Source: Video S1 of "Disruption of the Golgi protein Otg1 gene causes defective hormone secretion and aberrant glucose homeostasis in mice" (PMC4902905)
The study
The authors study Otg1, a gene encoding a Golgi-localized coiled-coil protein, using mice with a piggyBac insertion in the gene and rat pituitary GH3 cells, a growth-hormone-secreting line, in which Otg1 is knocked down with shRNA. They ask what the gene does in hormone secretion and intracellular transport.

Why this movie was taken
It is the control for the live imaging. A GH3 cell was co-transfected with VSVG-mEmerald and scramble (non-targeting) shRNA; a companion movie uses Otg1 shRNA. VSVG-mEmerald (shown in grey) is a fluorescent cargo reporter that goes from the endoplasmic reticulum through the Golgi to the plasma membrane at 37 °C. Single panel, spinning disk confocal, 48 h after transfection, one image every 0.5 s for 400 frames; printed clock 0.0 to 199.5 s. Scale bar 5 µm. Coloured lines are tracks the authors added (MTrackJ) for 10 randomly selected VSVG-containing vesicles; they are not fluorescence.

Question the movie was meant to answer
How do VSVG-mEmerald vesicles behave over time in a control GH3 cell, in speed and in direction?

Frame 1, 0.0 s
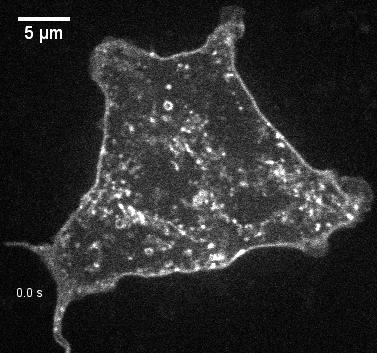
This GH3 cell is making VSVG, a transmembrane cargo that folds in the endoplasmic reticulum, passes through the Golgi and leaves in membrane carriers that fuse with the plasma membrane. In other cells, kinesins and dynein pull such carriers along microtubules in runs of roughly a micrometre per second, often broken by pauses or reversals, while actin and tethers hold others near the cortex. With non-targeting shRNA, Otg1 should be intact, so this cell sets the normal speed and directionality against which loss of this Golgi coiled-coil protein can be judged.

The pathway already appears to be running at steady state rather than waiting for a synchronized release: VSVG-mEmerald outlines the cell surface, including its thin processes and blunt protrusions, so much cargo has reached the plasma membrane. Inside, cargo sits in many small puncta, and in clusters and short tubule-like elements that are probably Golgi and post-Golgi membranes, though no Golgi marker confirms this. Puncta also crowd the cell's corners and lower edge. A few rings, one nearly 1 µm across, hold VSVG in their limiting membrane and look more like endosomes than small secretory carriers, so some puncta may be internalized cargo. The dimmer central area may be the nucleus. Motion and direction cannot yet be judged.

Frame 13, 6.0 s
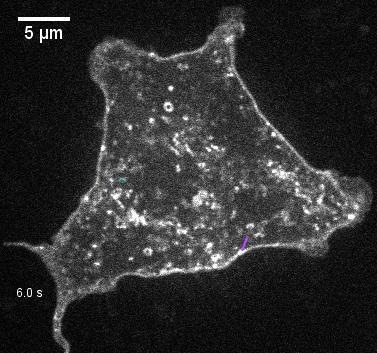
One tracked carrier makes the first clear directed move: it holds about 1 µm from the lower plasma membrane until roughly 1.5 s, then glides toward it and reaches the cortex by 4.5–5 s. The authors' track shows this as a single jump at 4.0 s because its points are sparse. The punctum itself covers about 0.8 µm in 3 s, near 0.25 µm/s. Slow or interrupted motor transport along a microtubule would fit, but small vesicles in other cells can diffuse that far (PMC10587482), so a motor is not proven. Arrival is not proof of fusion: the punctum stays distinct just inside a membrane already rich in VSVG, and no spreading flash is evident.

Toward the lower-left processes, a VSVG punctum parts from a brighter neighbour at about 1 s and moves roughly 0.7 µm outward by 3.5 s, then slows. It may have budded or detached, or two overlapping vesicles may simply have separated. The large ring and the brightest perinuclear clusters barely move, as expected of larger or anchored compartments, while small puncta among them rearrange. A second tracked vesicle, near the left-hand cluster, has only just begun.

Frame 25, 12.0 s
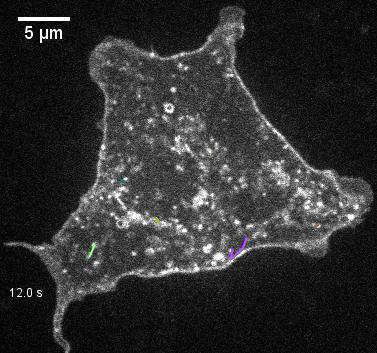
The carrier that reached the lower cortex does not fuse there; it slides along it. Its punctum moves about 0.6 µm parallel to the plasma membrane between 6 and 9 s, roughly 0.2 µm/s, always a few tenths of a micrometre inside, then holds until 12 s. A vesicle that stays separate from the membrane while gliding beside it is more likely loosely tethered, or carried on cortical microtubules or actin, than fused. The sharp dip to the edge and back in its track at 9.0–9.5 s is not matched by the punctum, so it is not evidence of opposing motors.

The other carriers are mostly held. The lower-left punctum stays close to where it stopped after its first few seconds; the track that appears there at 11.5 s records that earlier outward move, not a new run. The vesicle near the left-hand cluster drifts only a few tenths of a micrometre, and one beside that cluster's tubular membranes hardly leaves its start, as if tethered or not engaged with a motor. A track in the right corner has just begun.

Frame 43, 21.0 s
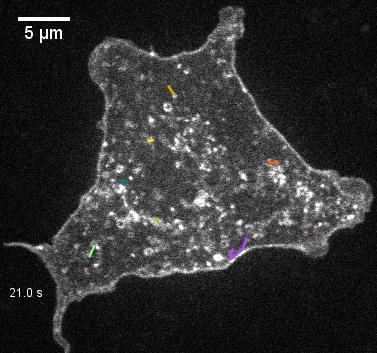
Carriers now creep rather than run, so little VSVG is being moved far in these seconds. The vesicle near the left-hand cluster drifts away from the nearby plasma membrane by about 0.7 µm between 6.5 and 21 s, about 0.05 µm/s. The vesicle above the large ring has drifted about 0.9 µm nearer to it over the first 18 s, at a similar rate, before its track appears. Movement this slow fits a loosely tethered vesicle, slow diffusion or cytoplasmic jostling better than sustained motor transport.

The track beside the right-hand cluster gains about 1.2 µm at 12.5 s, but VSVG membranes are dense at both of its ends and no punctum can be followed between them. Another new track flanks the upper cluster and spans about 0.6 µm.

The donor membranes change too: the left-hand cluster's tubule, continuous at 16.5 s, looks thinner and beaded by 21 s. It could be pinching into carriers or tilting out of focus, and no separation is clear.

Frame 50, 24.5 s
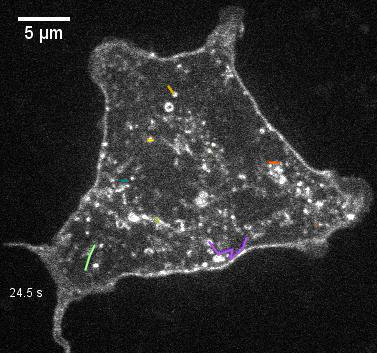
Carriers remain largely held, and the two apparent bursts here are not borne out by the VSVG puncta. The track near the lower membrane jumps about 3 µm within a second, first along the cortex and then obliquely inward, ending at 24.5 s. A bright punctum already lay within about 0.6 µm of that endpoint at 22.5 s, and it only shifts to the end of the track by 24.5 s. No vesicle is seen crossing from the cortex, so a run at 3 µm/s is not supported and the track may have passed from one vesicle to another.

The lower-left track likewise extends outward by about 1.5 µm at 23.0 s. A faint punctum is still near the old position at 22.5 s, and others lay near the new endpoint from about 17.5 s, so outward delivery is not shown. The vesicle near the left-hand cluster continues its slow creep.

Puncta fading from the blunt protrusions at 24.5 s, where the edges blur, suggest a focus shift rather than exocytosis.

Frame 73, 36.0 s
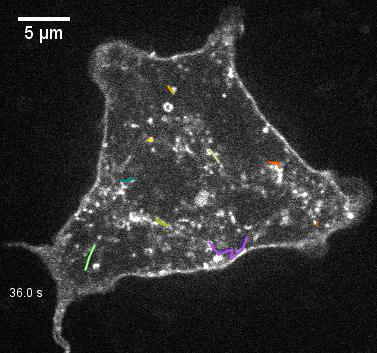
Carriers switch from holding to moving one at a time, so this looks like individual release or motor engagement rather than a cell-wide pulse of export. The vesicle flanking the upper cluster leaves its holding place at about 33.5 s and moves roughly 0.7 µm toward the edge of the dim central area by 36 s, near 0.3 µm/s. The vesicle above the large ring also reverses, moving about 0.7 µm away from the ring between 33 and 35.5 s, so it is not bound there. On the right of the upper cluster a punctum travels about 0.7 µm between 26 and 28 s, close to a newly drawn track. The punctum at the start of that track stays in place, so it is unclear which vesicle the track follows.

The vesicle near the left-hand cluster ends its slow creep, about 0.9 µm in all, by roughly 25 s and rests. The track along the left-hand cluster's tubule gains about 1 µm at 35 s, but no separate carrier can be resolved from the tubule. That tubule again looks extended at 30–32 s, so its beading at 21 s more likely reflected reshaping or focus than fission. The large ring stays in place.

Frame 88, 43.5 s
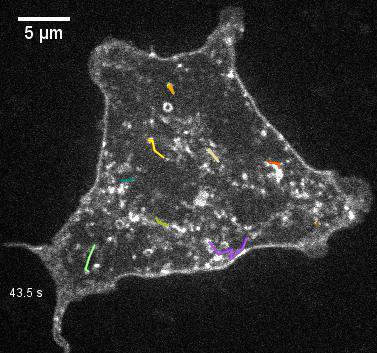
The carrier flanking the upper cluster keeps travelling along the edge of the dim central area, so VSVG traffic here is not simply a one-way flow to the plasma membrane. Its now faint punctum advances almost without a break, about 1.7 µm between 36 and 43.5 s, at roughly 0.2 µm/s. The curve follows the rim of the probable nucleus. A slow or repeatedly interrupted motor on one bent microtubule would fit; the motor is unseen. It may be a recycling endosome as easily as a secretory carrier, and its dimming means it is partly leaving focus.

The vesicle above the large ring completes its reversal, about 1 µm from its lower position by 39–42 s, so its movement is two-way and brings no net approach to the ring. The lower-left track only shifts about 0.3 µm sideways by 40 s. More small VSVG-lined rings are visible below the left-hand clusters, probably endosomes, though focus could reveal them.

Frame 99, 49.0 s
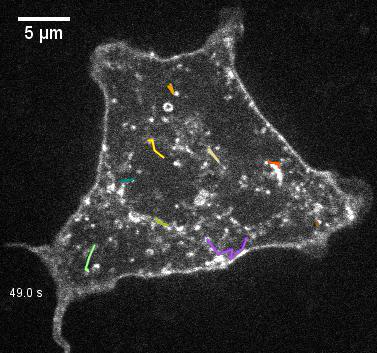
The tracked vesicle above the large ring shuttles rather than progressing. It leaves the far end of its path at about 43.5 s, pauses partway, and is back at the end near the ring by 46–47 s. That retraces roughly 1 µm at about 0.4 µm/s, and repeats the route of its earlier outward trip, which fits opposing motors on one microtubule or a vesicle swinging on a tether. This is movement with little net delivery of cargo.

The faint carrier skirting the probable nucleus is last followed near 46 s, then lost among membranes below the upper cluster, where a brighter VSVG punctum appears by 48.5–49 s. These could be one vesicle returning to focus or two different ones. The track near the lower membrane creeps only about 0.3 µm farther inward. Two short, rod-like VSVG carriers stand out above the lower membrane at 47.0 s but cannot be followed afterward; they may be tubular carriers, or vesicles blurred by their own motion.

The small rings below the left-hand clusters lose their open centres or disappear, probably by tilting or leaving focus. The large ring stays in place, so the whole cytoplasm is not drifting.

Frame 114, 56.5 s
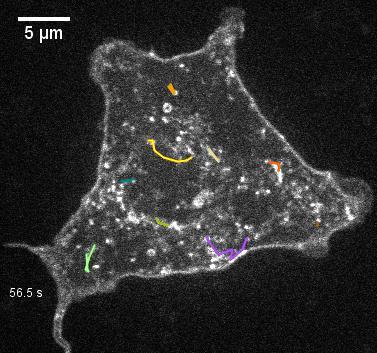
One carrier makes the clearest continuous run so far, and it skirts the probable nucleus instead of heading to the surface. A bright punctum below the upper cluster holds until about 50.5 s, then moves smoothly about 1.4 µm around the rim of the dim central area by 54.5 s, ending against puncta at the lower right of that cluster. At roughly 0.4 µm/s, this steady arc probably follows a microtubule bent around the nucleus. It continues the line of the faint carrier seen until 46 s, but the punctum appeared separately at about 49 s, so the two may not be the same vesicle. The route is circumferential, so it favours neither kinesin nor dynein.

Other apparent moves do not hold up. The lower-left track swings back about 1.5 µm at 49.5 s, yet a faint punctum had been near its new end since about 33 s, so no reversal is shown. The track beside the right-hand cluster bends about 0.7 µm along an elongated VSVG membrane at 52.5 s, while a punctum at the other end of the path stays put. The remaining tracked vesicles mostly jitter in place.

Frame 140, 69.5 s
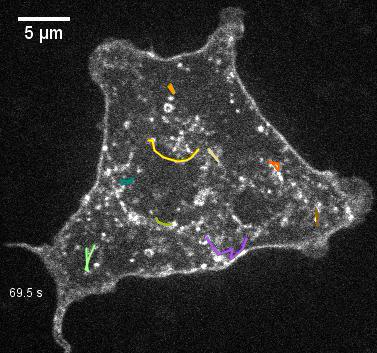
A newly active carrier near the upper-right plasma membrane moves first alongside that membrane: from 67.5 s it covers about 0.8 µm by 69.5 s, near 0.4 µm/s, toward a stationary bright VSVG punctum. The vesicle above the large ring also drifts about 0.5 µm closer to it between 60 and 69.5 s, slowly enough for diffusion or a slack tether.

Elsewhere holds dominate. The right-corner vesicle, which has stayed within less than a micrometre since 12 s, is last seen there at about 58–58.5 s; its track then ends about 1.4 µm farther from the lower plasma membrane, among crowded puncta. A brief motor-driven jump or loss of focus could explain this. The track around the probable nucleus lengthens by about 1 µm at 65.0 s, but a separate punctum had hovered near that endpoint since about 57.5 s, so one vesicle resuming its route is not secure. Apparent reversals near the left-hand and right-hand clusters cannot be separated from neighbouring membranes.

A curved VSVG-bearing tubule above the left-hand cluster, faint at 58.5 s, is distinct by 69.5 s. It may be extending along a microtubule or coming into focus; no carrier clearly detaches.

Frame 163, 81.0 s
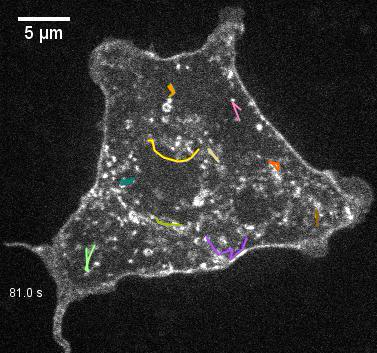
The upper-right carrier makes a round trip rather than an inward delivery. It comes within about 0.7 µm of the stationary bright punctum by 71 s, turns at about 72 s, and by 76.5 s has gone back 1.3–1.4 µm to near its starting point, at 0.3–0.4 µm/s each way. The two puncta stay separate throughout, so the turn is real and no fusion occurs. Opposing motors or a switch between microtubules could reverse it. The carrier then dims and is hard to follow.

The vesicle above the large ring reaches it: by 74 s it touches the ring's upper edge and it remains in contact to 81 s. This fits a carrier docking on an endosome, though overlap in depth would look similar and no fusion is visible.

Beside the left-hand cluster's tubule, a bright punctum sits still from 71 to 79 s and stays near that place when the track lengthens past it at 80.0 s, so no new run is shown.

The curved tubule above the left-hand cluster gives way to separate puncta by 79–81 s. That would fit fission into carriers, though a focus change remains possible, since the upper cluster also blurs.

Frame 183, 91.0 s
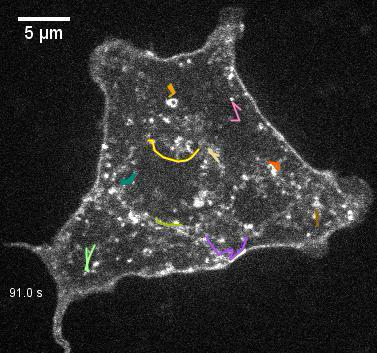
The large VSVG ring, which had held its place, moves while the tracked vesicle is against it. The vesicle lifts off the ring at about 85–87 s, settles back on its upper side by 88 s, and between 89.5 and 91.0 s the ring shifts about 0.6 µm away from the upper cluster with the vesicle still on its rim. Repeated contact followed by joint movement fits a carrier docking on an endosome, with a motor or tether pulling the pair. VSVG cannot be seen mixing into the ring, so fusion is unproven.

Near the left-hand cluster, a rod-like VSVG punctum comes down about 0.6 µm from the region of the curved tubule between 81 and 86.5 s, stopping beside the tracked vesicle's path. The track bends out to this spot at 87.0 s, so the step probably reflects this arriving membrane rather than the vesicle leaving. Tubule fragments moving off would support fission at 81 s, but a faint streak returns there, so focus still contributes.

The upper-right track adds about 0.8 µm inward at 84.0 s, where its vesicle is too faint to confirm the move. The track beside the upper cluster makes a short side step at 85.0 s.

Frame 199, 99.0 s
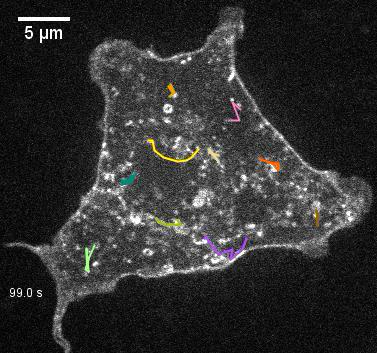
The contact between the large VSVG ring and the tracked vesicle ends without lasting fusion. The vesicle lies on the ring's side at 91–91.5 s, fills its open centre at 92–93.5 s, is on its upper edge again by 94–96 s, and is clearly separate from 97 s, back near the end of its track. It therefore either passed over the ring or docked and released; kiss-and-run exchange is possible but unseen. The ring drifts about 0.7 µm back toward the upper cluster as the vesicle leaves, undoing its shift, as if loosely tethered and briefly pulled.

The tracked carriers otherwise stay paused. The track beside the right-hand cluster lengthens inward by about 1 µm at 94.5 s, but a punctum already lay at that endpoint by 90.5 s, so the move was earlier and its speed is unknown. The track along the left-hand cluster's tubule shows a slight turn-back at 98.5 s.

Just inside the upper-right plasma membrane, neighbouring puncta give way to a short rod lying against it, possibly a tubular carrier at the cortex, without evidence of exocytosis.

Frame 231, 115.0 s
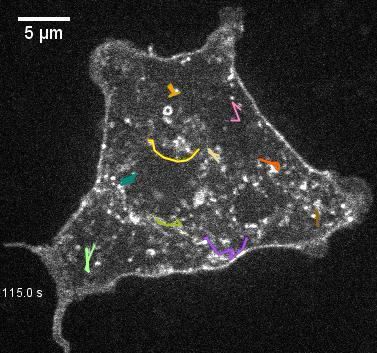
Nearly all tracked carriers stay in the held phase for these 16 s, so traffic is dominated by pauses, as expected if each vesicle engages a motor only occasionally. The vesicle near the left-hand cluster merely jitters within its worn path. The clearest movement comes from the one above the large ring: between about 108 and 114 s it creeps about 0.4 µm sideways, away from the line it had shuttled along. At under 0.1 µm/s this looks like slipping on a tether or slow diffusion rather than a motor run.

Below the left-hand cluster, VSVG membranes stay aligned as thin streaks running toward the lower-membrane carrier's path, which fits a shared microtubule bundle, though none is labelled.

At the upper plasma membrane, a small bump becomes a VSVG-lined spike just under 1 µm long within about 2 s, by 101.5 s, and persists, probably an actin-based filopodium. The cortical rod at the upper right shortens to a punctum, without a spreading flash to indicate exocytosis.

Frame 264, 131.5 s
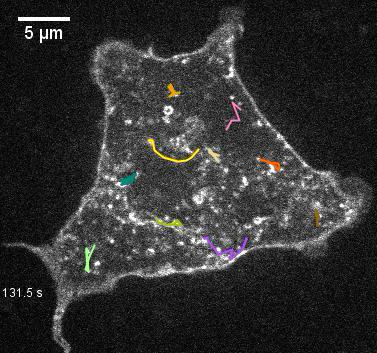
Tracked carriers remain in the held phase, with no run that the VSVG puncta confirm. The upper-right track lengthens by about 1.1 µm toward the cell centre at 123.0 s, but faint puncta had been near its new end since before 115 s and none is seen making the journey, so inward, dynein-like transport is not shown. The vesicle above the large ring slips a few tenths of a micrometre back toward its old path, and the track along the left-hand cluster's tubule thickens slightly at 116.5 s without travel.

Larger membranes are more active. Above the lower plasma membrane, right of the tracked carrier, a compact VSVG body seen at 118 s opens into a small ring by about 121 s and keeps its place until 129.0 s. By 131.5 s a short streak extends from that spot, perhaps a tubule drawn from an endosome, but no carrier separates. The upper cluster also loses bright puncta and rearranges. Puncta fade in the blunt protrusions at 131.5 s, so a focus shift could contribute to both late changes.

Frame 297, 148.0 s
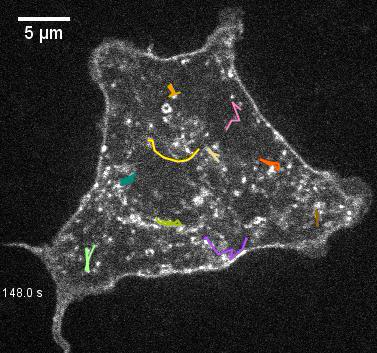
Tracked carriers stay almost entirely in the held phase, with only two paths doubling back. The track beside the right-hand cluster returns about 1 µm toward the cluster at 134.0 s, so its earlier inward move was not a committed direction, though the crowded membranes hide the vesicle itself. The track along the left-hand cluster's tubule goes back over its own path at 140.5 s, clearer than its slight turn-back at 98.5 s, so that route too is used both ways. The vesicle near the left-hand cluster only jitters.

The streak drawn from the small endosome-like membrane above the lower plasma membrane curls at 134.5–137.5 s, then shortens to a stub by 148.0 s. The tubule may have retracted, broken up or left focus, so fission remains unsupported.

The upper cluster opens from a dense patch into more discrete puncta. That could reflect carriers dispersing from Golgi or endosomal membranes, but no individual exit can be followed.

On the left plasma membrane, a bright VSVG punctum holds its position from about 136 to 148.0 s without fading or spreading, which fits a tethered carrier rather than one that has fused.

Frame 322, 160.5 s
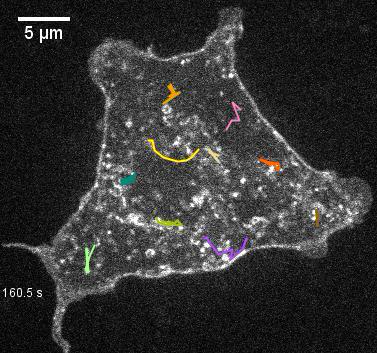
The tracked vesicle above the large ring travels to it for a third contact, and this time does not come away. From 149.0 to 151.0 s it moves about 0.7 µm to the ring's upper edge, roughly 0.35 µm/s. The approach can be followed frame by frame, so its identity is secure; the longer jump in its track at 152.0 s overstates the speed. It sits on the rim from 152 to about 154 s, and from 155 s no separate punctum is visible. That fits lasting docking or fusion with an endosome, although loss of focus would look similar, and the ring does not become brighter as simple delivery of cargo would predict.

Beside the vesicle near the left-hand cluster, VSVG puncta give way to a thin, nearly continuous tubule about 2 µm long by 158.5 s, pointing toward that cluster. It may be drawn out along a microtubule or moving into focus.

The bright punctum on the left plasma membrane appears as two at 153–154 s, and one stays bright at the membrane to 160.5 s, so it remains tethered rather than fusing. A punctum near the right-hand edge drifts to just inside the plasma membrane by 160.5 s. Other tracked carriers stay paused.

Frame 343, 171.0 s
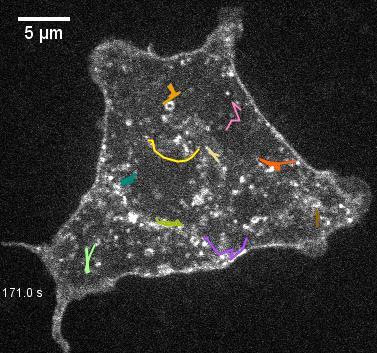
The large VSVG ring makes its longest move so far: after dimming at about 161.5–162.5 s it shifts about 1 µm away from the upper cluster by 165 s, near 0.4 µm/s, leaving membrane puncta behind, and stays there to 171 s. The vesicle that reached it is no longer visible as a separate body. Movement this directed fits an endosome pulled briefly by a motor, while the dimming shows that it also moved in depth.

The track beside the right-hand cluster extends about 1.6 µm outward at 165.0 s to a punctum just inside the upper-right plasma membrane. That punctum was already there at 160.5 s and had been within a micrometre of it for several seconds before, so no fast outward run occurred in this interval. It holds at the cortex to 171.0 s without a spreading flash, so tethering is likelier than fusion.

Above the lower plasma membrane, a ring-like membrane still open around 166–167.5 s narrows into a bright rod by 171.0 s, perhaps an endosome tubulating or tilting. Other tracked carriers remain paused.

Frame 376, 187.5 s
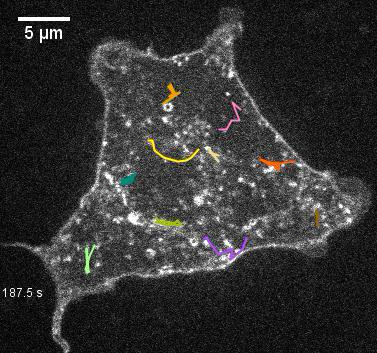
The large VSVG ring returns: between 170 and 174 s it moves about 0.6 µm back to near its old position, then stays open and almost still, with no carrier seen leaving it. Its repeated excursions and returns fit an endosome on a loose tether that a motor occasionally pulls.

The upper-right track gains about 0.7 µm away from the nearby plasma membrane at 171.5 s, but no vesicle bright enough to follow makes that step, so a steady inward bias is not established. The punctum at the right-hand cortex adds no travel; its hold continues without fusion.

Near the left-hand cluster, VSVG membranes form thin streaks on a common line by 187.5 s, probably tubules or carriers lying along one microtubule bundle.

Under the upper plasma membrane, one or two puncta become a small group from about 181 s. They may be carriers gathering at the cortex, but a focus shift could also reveal them, and none shows a spreading flash.

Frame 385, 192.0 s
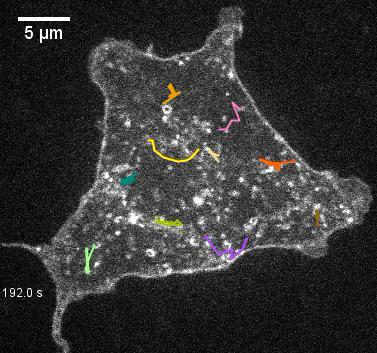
The tracked carriers are all in the held phase, with no path extending over these 4.5 s, so visible change is confined to larger VSVG membranes and untracked puncta.

Above the lower plasma membrane, right of the tracked carrier, an elongated VSVG membrane opens into a small ring by 191.0 s and is still open at 192.0 s. This is probably the body that narrowed into a rod by 171.0 s. The return to a ring favours an endosome reversibly changing shape or tilting over a tubule lost by fission.

Near the left-hand cluster, the thin streak becomes beaded by about 190 s and is mostly separate puncta by 192.0 s, while the curved membrane above it grows more distinct. Such opposite changes fit tubules shifting through the focal plane, though fission is possible.

Under the upper plasma membrane, the puncta touching the cortex fade after about 190 s while two just beneath it remain, so gathering at the cortex was not sustained; without a spreading flash, their loss is not evidence of exocytosis.

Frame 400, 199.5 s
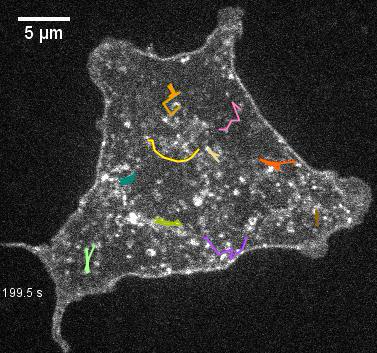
The large VSVG ring moves again, and the tracked vesicle that reached it may now be part of it. No separate punctum is visible on or beside the ring before its track resumes. The track crosses to the ring's lower side at 193.5 s and turns to end on it at 199.5 s, while the ring itself shifts about 0.6–0.7 µm between 198 and 199.5 s. The track therefore probably follows the ring or a vesicle hidden on its rim. A docked or fused carrier carried by an endosome would fit, but merging of VSVG is not shown.

No other tracked vesicle adds clear travel. Over the whole recording, this control cell's carriers mostly pause, creep at below about 0.15 µm/s, and now and then make runs of 0.7–1.7 µm at roughly 0.2–0.4 µm/s, often turning or reversing. These speeds come from puncta followed between frames; the track lines jump between sparse points and look faster than the vesicles. None gave clear evidence of exocytosis. Whether Otg1 supports this pattern requires the knockdown comparison.

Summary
In this control GH3 cell, VSVG traffic appears to be in steady state. From 0.0 s the cargo is already on the plasma membrane and in puncta, perinuclear clusters, tubules and rings, which are probably a mixture of Golgi, secretory and endosomal membranes. Carriers mostly hold or creep, and occasionally make unsynchronized runs that could be motor transport along microtubules, although no motor or microtubule is labelled. One reaches the lower cortex by 4.5–5 s and slides along it to 9 s without fusing. Others follow the rim of the probable nucleus (33.5–46 s and 50.5–54.5 s, possibly one vesicle). A carrier beside the upper-right membrane goes out and back (67.5–76.5 s). The vesicle above the large ring shuttles, touches it from 74 s and again at 88–96 s, separates, and joins it once more at 151 s without being seen apart afterward; the ring then makes excursions of up to 1 µm. Tubules and clusters reshape, partly through focus changes. No carrier shows clear fusion with the plasma membrane.

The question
The movie answers this partly. Puncta that can be followed between frames run 0.7–1.7 µm at roughly 0.2–0.4 µm/s; most of the time they move at below about 0.15 µm/s or hold. The authors' tracks join sparse points, so their jumps look like 1–3 µm/s bursts that the puncta usually do not show, and several tracks step to a punctum that was already there. Very fast runs in crowded regions could still be missed. Direction is mixed: toward the cortex (1.5–5 s), along it (5–9 s), around the probable nucleus (33.5–54.5 s), and back and forth (33–47 s, 67.5–76.5 s). Ten tracks in one cell, some of uncertain identity, cannot set a population speed. In the companion Otg1-knockdown movie most drawn tracks stay within about a micrometre, but one cell of each kind cannot establish Otg1's role. Carrier type and microtubule polarity are unknown.

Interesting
1. One tracked vesicle touches the large VSVG ring repeatedly (74–84, 88–96 and from 151 s), the ring moves during or after contact, and from 155 s the vesicle is not seen apart. This could be docking followed by fusion with an endosome. Confidence is moderate for contact and low for fusion, because overlap in depth or lost focus could mimic it and the ring does not brighten. Fast volumetric imaging with Rab5, Rab7 or Rab11 markers would test it.

2. Carriers follow a curved route around the probable nucleus at 0.2–0.4 µm/s (33.5–46 and 50.5–54.5 s). A bent microtubule may guide them. Confidence is moderate for the route and low for one vesicle making the whole trip. Labelling microtubules and the nucleus, then depolymerizing microtubules with nocodazole, would test it.

3. Carriers near the plasma membrane turn back or glide beside it instead of fusing: one along the lower cortex (5–9 s), one at the upper right (67.5–76.5 s). They may be loosely tethered secretory vesicles or internalized VSVG. Confidence is low. Labelling surface VSVG with antibody, or releasing a synchronized wave of temperature-sensitive VSVG, would separate endocytic from secretory carriers.

